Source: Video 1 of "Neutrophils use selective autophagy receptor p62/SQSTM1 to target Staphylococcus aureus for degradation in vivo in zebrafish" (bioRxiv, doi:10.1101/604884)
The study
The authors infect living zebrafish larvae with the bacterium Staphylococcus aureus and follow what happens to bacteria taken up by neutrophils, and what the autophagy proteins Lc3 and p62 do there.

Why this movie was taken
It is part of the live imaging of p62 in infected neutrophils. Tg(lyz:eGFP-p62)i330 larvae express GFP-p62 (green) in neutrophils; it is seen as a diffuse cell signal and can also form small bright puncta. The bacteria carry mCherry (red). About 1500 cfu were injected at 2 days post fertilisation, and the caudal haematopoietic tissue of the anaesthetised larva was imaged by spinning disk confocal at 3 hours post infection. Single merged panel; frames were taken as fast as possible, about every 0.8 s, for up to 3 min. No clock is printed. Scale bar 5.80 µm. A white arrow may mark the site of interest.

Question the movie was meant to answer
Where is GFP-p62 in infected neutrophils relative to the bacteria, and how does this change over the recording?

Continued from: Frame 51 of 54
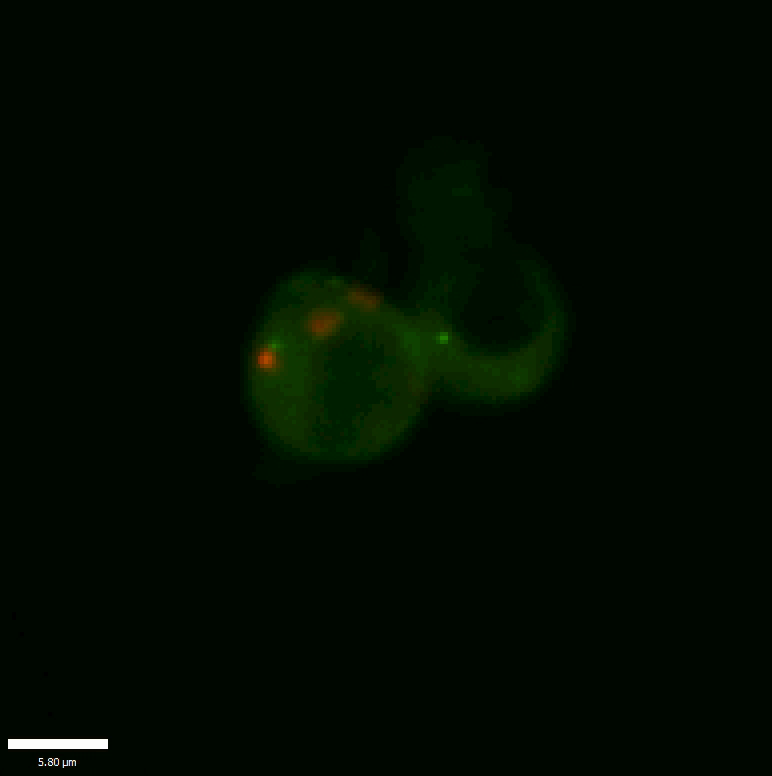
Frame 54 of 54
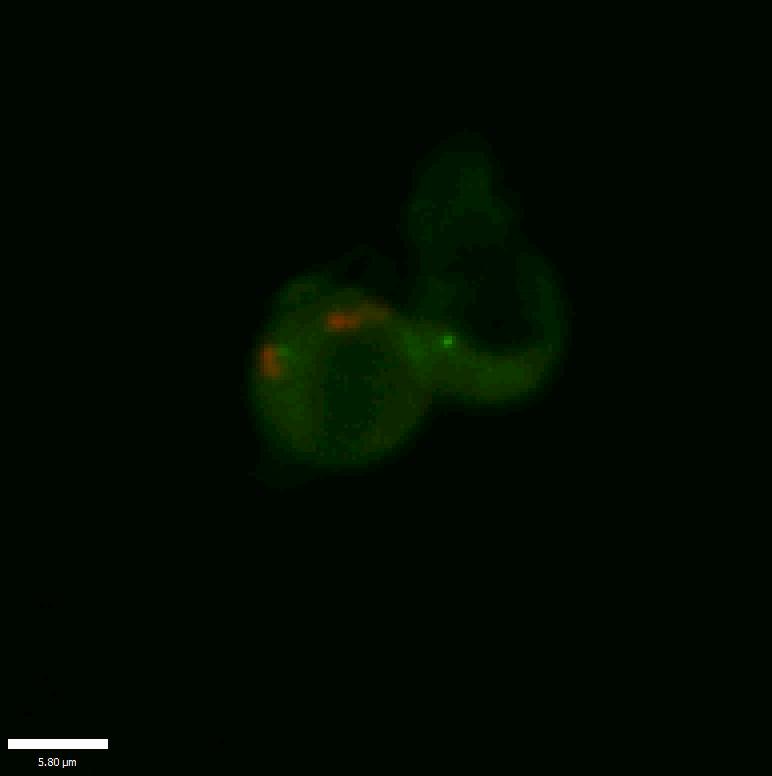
The p62 punctum keeps its loose link to the bacteria to the end. Over about 2.4 s the bacterial spot stretches back into a short pair along the cell edge, probably by tilting, and the punctum swings back to the interior-facing side of one end, with their centres still about 0.9–1.2 µm apart. It dims slightly, but no coat forms. Across the recording this favours a p62 body tethered to these bacteria or their phagosome, while other p62 bodies sit without visible bacteria: the one at the neighbour contact is still bright.

The outer bacterial clusters close from about 2.7 to 1.7 µm and now lie almost end to end, still without a distinct punctum. This weakens my inference that they are separate compartments; one flexible compartment also fits.

Beside them the infected cell's margin draws inward by about 0.5 µm, next to a rounded bulge and a faint looped fold. This is probably actin-driven ruffling by this cell, though the fold's owner is unclear.

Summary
Neutrophils engulf bacteria into phagosomes; p62 can link ubiquitinated cargo, including bacteria in damaged vacuoles, to Lc3-positive membranes. In other work with this reporter, GFP-p62 lay at *S. aureus* in about 60% of infected neutrophils at 2 h, as puncta rather than whole-vesicle coats (PMC8078660). Here, over about 42 s, one neutrophil that appears to contain *S. aureus* keeps most GFP-p62 diffuse, but a small punctum stays by one bacterial pair. Between about 5 and 7 s both cells shift through focus, and the punctum is at the same end of the pair when they return. From about 7 to 14 s these bacteria move nearly 2 µm toward the cell edge; the punctum trails 1.2–1.6 µm behind, then closes to about 0.7 µm. Until about 34 s it repeatedly touches, loosens and swings around one side as the pair appears to tilt. It blurs near 34 s, sharpens within 0.8 s, and ends beside the bacteria.

The neighbour, without visible bacteria, carries its own puncta and crawls past: between about 7 and 34 s its broad protrusion advances about 5 µm and its rear margin retracts about 3 µm. A gap separates the two cells at first; they touch or overlap from about 7 s.

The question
The movie answers it partly. GFP-p62 is mostly diffuse, with one compact punctum beside one bacterial group (frames 1, 10, 23, 44 and 54), on average about 0.9 µm and never more than about 1.6 µm from the bacterial centre when both can be located. The contact is dynamic: the punctum follows, separates slightly and returns (frames 16–37 and 44–54), without visibly forming a coat. This favours a loose link to the bacteria or their phagosome, but shared cytoplasmic flow remains possible. The outer group has only faint, transient p62 overlap. Focus changes around frames 8 and 43 make brightness changes unreliable. The punctum was there before filming, so its recruitment is not seen, and one infected cell in one plane cannot show Lc3 involvement, degradation or bacterial fate.

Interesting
1. p62 stays on one side of one bacterial group. This could mark a local break in the phagosome membrane, or a p62 aggregate stuck to it. I am fairly confident of the asymmetry in this plane, but not of its cause. Rapid two-colour z-stacks with galectin, ubiquitin or Lc3 reporters would test it.

2. The brightest puncta lie away from visible bacteria, in the neighbour or at the cell contact. In the companion recording, too, the brightest p62 body sits 2–3 µm from the clearest bacteria. They could be stress-induced aggregates, remnants of digested bacteria or products of reporter overexpression. I am confident that they exist, but bacteria could lie out of plane. Full-depth imaging, uninfected controls and endogenous p62 staining would separate these.

3. The punctum-associated bacteria move from near the cell centre to within about 1 µm of its margin, and a p62-poor region, probably nucleus, comes into view centrally. This could be phagosome transport, cytoplasmic flow or cell rotation, with part of the change due to a shift in depth. I am confident of the displacement in projection only. Three-dimensional tracking with nuclear and membrane markers, plus microtubule or actin inhibitors, would distinguish them.

